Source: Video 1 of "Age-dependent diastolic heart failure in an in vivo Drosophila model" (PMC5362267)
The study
The authors build a fluorescence imaging and analysis method to measure heart function in intact, unanaesthetised adult flies, and use it to ask how the heartbeat changes with age and which potassium channels it needs.

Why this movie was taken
It illustrates the method in a 10-day-old wild-type (w1118) adult female. The red fluorophore tdTomato is expressed in working heart muscle cells (R94C02 enhancer) and shown in greyscale. The fly is glued to a coverslip and filmed through the cuticle of the dorsal abdomen, over the region containing the second and third heart chambers. Right: the heart, with yellow marks at the automatically detected heart wall positions. Left: the resulting chamber diameter (µm) over time in a streaming 1 s window; red triangles mark the called start and blue triangles the called end of each contraction. Recorded at 120 frames per second, played at one-third speed. No clock is printed; some file frames are repeats.

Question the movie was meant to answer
Can the heart walls be followed through successive beats and turned into contraction and relaxation calls, and how does the beating behave along the heart over time?

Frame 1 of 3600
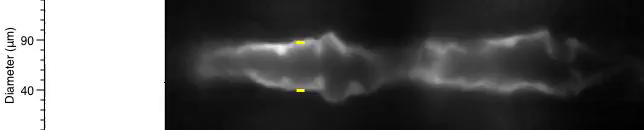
The fly heart is a muscular tube under the dorsal abdominal cuticle that pumps hemolymph through an open circulation. Its walls are paired, thin cardiomyocytes meeting around a lumen. Hemolymph enters through slit-like ostia, and valve cells separate the chambers. From other work, the beat is myogenic: depolarisation admits calcium, the sarcomeres shorten and the lumen narrows. Potassium currents then repolarise the membrane, calcium is cleared, and elastic matrix and suspending alary muscles help reopen the tube. Adult hearts also pump backward periodically, and their valves let that retrograde flow through (PMC11925464).

Here tdTomato marks the working cardiomyocytes, so wall position reports mechanical state, not voltage or calcium. The experiment asks whether diameter alone can time contraction and relaxation in an intact, awake fly, giving a baseline for the effects of age and potassium channel loss.

The measured chamber is about 48 µm across between the detector's two marks, which is the trace's only point so far, while its wall flares wider beside the waist and the far end of the neighbour is wider still. A single frame cannot say whether this muscle is contracting, relaxing or at rest. The dim waist between chambers is probably the valve region, where this enhancer may label weakly; the flared, infolded walls beside it may be ostia. Overlying cuticle or defocus could also dim the waist.

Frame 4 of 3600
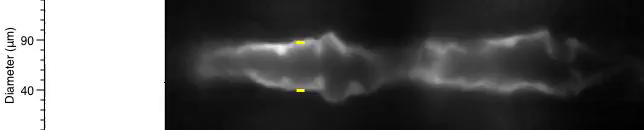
The measured chamber is refilling fast. The trace takes it from about 48 to 72 µm in the first 25 ms, close to 1 µm per millisecond, so its cardiomyocytes are letting go and the tube is springing open. Stored elastic recoil and alary pull are the likely drivers, since this heart muscle can only shorten actively. tdTomato reports wall position alone, so the calcium clearance and repolarisation that should come before reopening are not visible. No contraction has been called yet.

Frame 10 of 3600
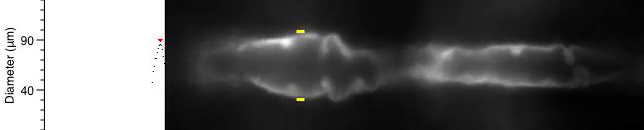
The measured chamber finishes refilling and turns to contraction. Its cardiomyocyte walls swing apart from about 48 to 86 µm in roughly 65 ms by the trace, fast at first and slowing near the peak. That profile fits elastic recoil and alary pull drawing hemolymph in, with the pull fading as the tube fills.

At maximum diameter the method calls contraction start, and the walls then begin to close as, presumably, calcium-activated sarcomeres shorten. Paired infoldings in its opposite walls near the waist gape widely during the refilling and are much narrower once contraction is under way, which strengthens the case for ostia.

The chambers are out of step. The neighbour barely changed overall while this one filled, its far end already starting to narrow, and by this chamber's contraction it is clearly narrower, so it probably started contracting first. That hints at a wave travelling toward the measured chamber, though one partial beat cannot establish direction.

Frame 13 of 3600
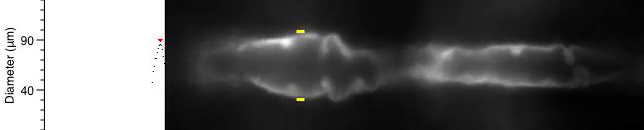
The measured chamber is now well into its contraction, at about 67 µm some 35 ms after the called start. The trace steepens to about 7 µm per camera frame (8 ms), so the cardiomyocytes are near their fastest shortening, and the smooth curve leaves no pause between filling and contraction.

The neighbour is already narrow along its whole length, about 40 µm at its far end, while the measured chamber still has a third of its way to close or more. It therefore leads in this beat, which fits a contraction wave arriving from the neighbour's side. The infolded lips beside the waist have come together, as ostia would if rising pressure sealed them, although flow is unseen.

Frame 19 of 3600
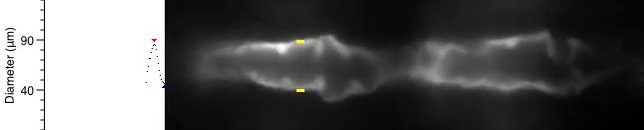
The measured chamber completes its contraction: the walls close from about 67 to 47 µm and the trace flattens as the method calls the end. From maximum opening this took roughly 80 ms by the trace and took nearly half off the diameter at that site. The slowing suggests sarcomere force is fading and elastic recoil is taking over. Presumably potassium currents are repolarising the membrane and calcium is being cleared, though neither is visible.

The neighbour, already narrow last time, now re-expands, most strongly at its end farthest from the waist. It therefore leads in relaxation as well as contraction, which strengthens the case for a wave running toward the measured chamber. Hemolymph pushed in by the contracting chamber could also help widen it.

The measured chamber's ostial region, on the neighbour's side, is already wider than its midsection. It has probably passed its narrowest point and begun to reopen, so the called end is local to the measured site.

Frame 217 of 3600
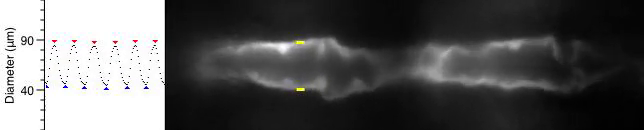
The heart beats in a regular rhythm. The last second holds six contraction starts about 165 to 175 ms apart, roughly 6 beats per second, each followed by one called end, so the walls can be timed beat by beat. The measured chamber swings between about 84–86 and 45–48 µm every time and is now nearly as narrow as at the end of its first beat, so the muscle shows no sign of fading.

Contraction takes about 85 to 110 ms and slows into its end; reopening is quicker, about 60 to 85 ms, and fits stored elastic recoil. No plateau follows filling, so the next excitation probably arrives as soon as the tube is full.

The neighbour still narrows and reopens first, about 30 ms ahead at its far end, so the wave keeps its direction, perhaps from a pacemaker beyond that chamber. The measured chamber's ostial region, closer to the neighbour, closes about as deeply as the midsection and leads it by several milliseconds, as expected if the wave enters from that side. Its infolded lips part early in each refilling, which fits ostia admitting hemolymph.

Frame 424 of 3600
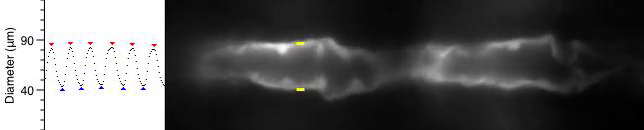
The heart keeps the same state: about six beats per second, with the neighbouring chamber still narrowing and reopening before the measured one, so the contraction wave has not reversed.

Beat timing is now slightly less even, with starts about 150 to 185 ms apart. Contraction stays near 90 ms, while refilling varies from about 70 to 90 ms. The longer beats approach full opening more slowly, so my earlier "no plateau" holds only for the shorter ones. Probably the pacemaker fires a little later on some beats while the contraction itself is unchanged. These differences span only a few camera frames, so they are modest evidence. Maximum and minimum diameters are both 1 to 3 µm smaller, leaving the stroke near 40 µm and no sign of weakening.

The paired infoldings open on every beat within about 30 ms of the called end, gape widest when the chamber has reopened to only about 70 µm, and press together around full opening and early contraction. This fits ostia admitting hemolymph during the fast part of refilling, then sealing against backflow, though flow itself is unseen.

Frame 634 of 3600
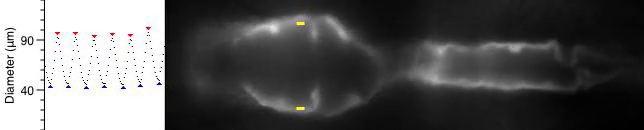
The heart has reversed its wave, and it paused to do so. After the last beat in the original direction the measured chamber refilled to about 80 µm and held there for some 60 ms while the neighbour also stood open, a relaxed gap that stretched one interval to ~230 ms. The chamber then widened to 91 µm and contracted with the neighbour still wide. The neighbour has since narrowed later, reaching its smallest width as the measured chamber reopens. Its waist end narrows slightly before its far end, which fits a wave running away from the measured chamber. The late widening came before the neighbour contracted, so hemolymph was probably pushed in from the chamber on the other side.

The beat has also become faster and larger: starts are ~150 ms apart (6.6 per second), and peak diameter rises from 81–86 to 90–98 µm while the minimum stays near 47–50 on most beats. Contraction still lasts ~90 ms, but refilling shortens to ~60 ms and the rounded peaks disappear.

The probable ostial lips, which parted on every earlier beat, now stay pressed together throughout refilling, so the chamber must fill along the tube. In mosquitoes the abdominal ostia likewise admit hemolymph only during headward pumping (PMC6121077), so the original wave was perhaps headward and this one backward. Probably a pacemaker at the other end has taken over.

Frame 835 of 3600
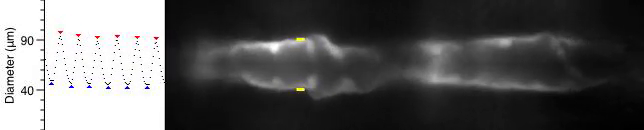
The heart keeps the reversed wave, and a full cycle strengthens that reading. The neighbour is still wide just after the measured chamber starts contracting, only partly narrowed as that contraction nears its end, and narrowest about 10 to 40 ms later, while the measured chamber refills. Its waist end again narrows slightly before its far end.

Beating has slowed slightly, from intervals of about 150 to 158–175 ms, overlapping the original rhythm. Refilling varies from about 50 to 85 ms, while contraction stays near 85 to 90 ms on most beats, so rate again varies mainly through relaxation and pacemaker timing. Peaks drift from about 93 to 88 µm, still slightly above those before reversal, with minima mostly 45 to 50 µm. Direction may therefore affect filling more than rate, though one reversal cannot prove it.

The probable ostia change within this bout. Their lips first stay pressed together, then about two seconds after the reversal they begin to part again on some beats, early in refilling at about 57 to 67 µm, and shut before the chamber is full. The wave has not turned, so direction alone does not hold them closed. Perhaps the slower, smaller beats leave less pressure in the lumen, letting hemolymph push in from outside.

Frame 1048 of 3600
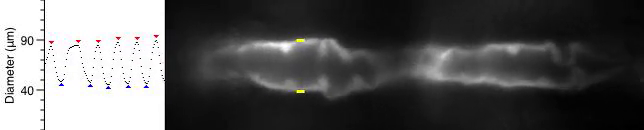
The heart has switched its wave back to the original direction. The reversed beats first slowed to intervals of up to ~190 ms and shrank to peaks of 83–86 µm. In the last of them the neighbour was still wide while the measured chamber contracted. Both chambers then reopened together and stood open, and the neighbour contracted first, so it leads again.

The switch falls in one long beat. The measured chamber refills to about 82 µm, then creeps to 85 over ~65 ms, giving a ~225 ms interval, much like the pause that came with the first reversal. The muscle waited, relaxed, probably because the pacemaker driving the reversed wave fell silent and the other took time to fire. The next contraction is slower (~100 ms); later ones mostly take ~85 ms at 150 to 165 ms intervals.

The probable ostial lips gape widely during this pause and open again in the refilling of every following beat, as they did before the reversal. Peaks then climb from 85 to about 90 µm, overlapping the reversed beats, which weakens my suggestion at frame 835 that direction sets filling. Hemolymph from the contracting neighbour may add to elastic filling.

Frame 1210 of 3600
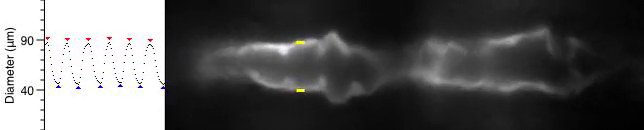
The heart has settled back into its original pattern, with no further reversal or pause. The neighbour's far end narrows first, as the measured chamber reaches full opening. The neighbour is narrowest midway through the measured chamber's contraction, then reopens from its far end. The wave also crosses the measured chamber itself: its ostial region is already widening while the midsection closes to about 46 µm. This sequence supports a pacemaker beyond the neighbour, and a relaxation front following the contraction.

Beats now come every 160 to 185 ms (about 5.8 per second), with most contractions lasting about 85 to 100 ms and refilling 75 to 90 ms. Peaks fall from ~90 to 85–89 µm while minima stay near 47 µm, so the chamber fills slightly less but empties to the same size. The high peaks at frame 1048 were therefore probably transient after the switch, which partly restores a link between direction and filling, although slow changes in hemolymph supply could also explain it. The probable ostia keep opening in each refilling, as in the first seconds.

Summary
The fly heart is a tube of paired cardiomyocytes. The walls contract to expel hemolymph, then reopen, probably by elastic recoil and alary pull, while probable ostia part early in refilling and seal by early contraction. tdTomato reports wall position only.

The notes stop at frame 1210, about 10 s of heart time at 120 frames per second. For the first ~3.7 s the measured chamber cycled between about 85 and 46 µm, six times per second, with its neighbour leading by about 30 ms. At ~3.7–3.8 s both chambers paused open and the wave reversed: the neighbour now lagged by 30–40 ms, peaks rose to 90–98 µm, the rate rose to 6.6 per second, and the ostial lips stayed shut. From ~6 s the lips opened again on some beats as beating slowed and peaks shrank. At ~7.8–8 s a second relaxed pause came with the return to the original direction, and the lips again opened every beat. By ~10 s rate and diameter were near their starting values. Contraction mostly stayed near 85–110 ms, while refilling varied from about 50 to 100 ms apart from the two pauses (~145 ms). The movie runs on to 30 s with further reversals, and from ~17.5 s the rhythm becomes irregular, with intervals up to ~670 ms.

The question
Yes for timing at one site. In the noted 10 s every beat received one start and one end, including slow, large and paused beats. Over the whole movie there are 165 of each, although in the irregular stretch the walls blur and at least one interval holds two ends for one start. The calls separate a steady contraction from a more variable refilling. They have no independent check here, and mechanical start is not electrical start.

Behaviour along the heart is answered partly. Direction is not fixed, and both switches in the noted part fall within single long beats. Only one site is plotted, so the lags come from the picture averaged over many beats, and wave speed within a single beat stays unresolved. Which end is the head is not marked.

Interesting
1. The wave reverses and returns within seconds, each time through a pause with both chambers open. Pacemakers at opposite ends may compete, one falling silent before the other takes over. I am confident of the reversals and pauses, less so of the cause; nerve input could also trigger them. Diameter traces from several chambers with calcium imaging, or optogenetic pacing at either end, would test it.

2. The probable ostia open on every beat of the original direction but stay shut in the first two seconds after reversal, while the chamber fills to its largest size. Filling then probably comes along the tube. Mosquito abdominal ostia admit hemolymph only during headward pumping (PMC6121077), so the original wave may be headward. I am confident of the lip movement, less so of flow or direction. The later partial reopening shows that direction is not the only control. Tracer particles would test it.

3. Peak diameter rises with reversal and declines within the reversed bout, while the minimum hardly changes. Filling may depend on wave direction or hemolymph supply, and contraction seems to empty the chamber to a set size. Confidence is moderate to low. Many reversals, with tracer flow, would test it.

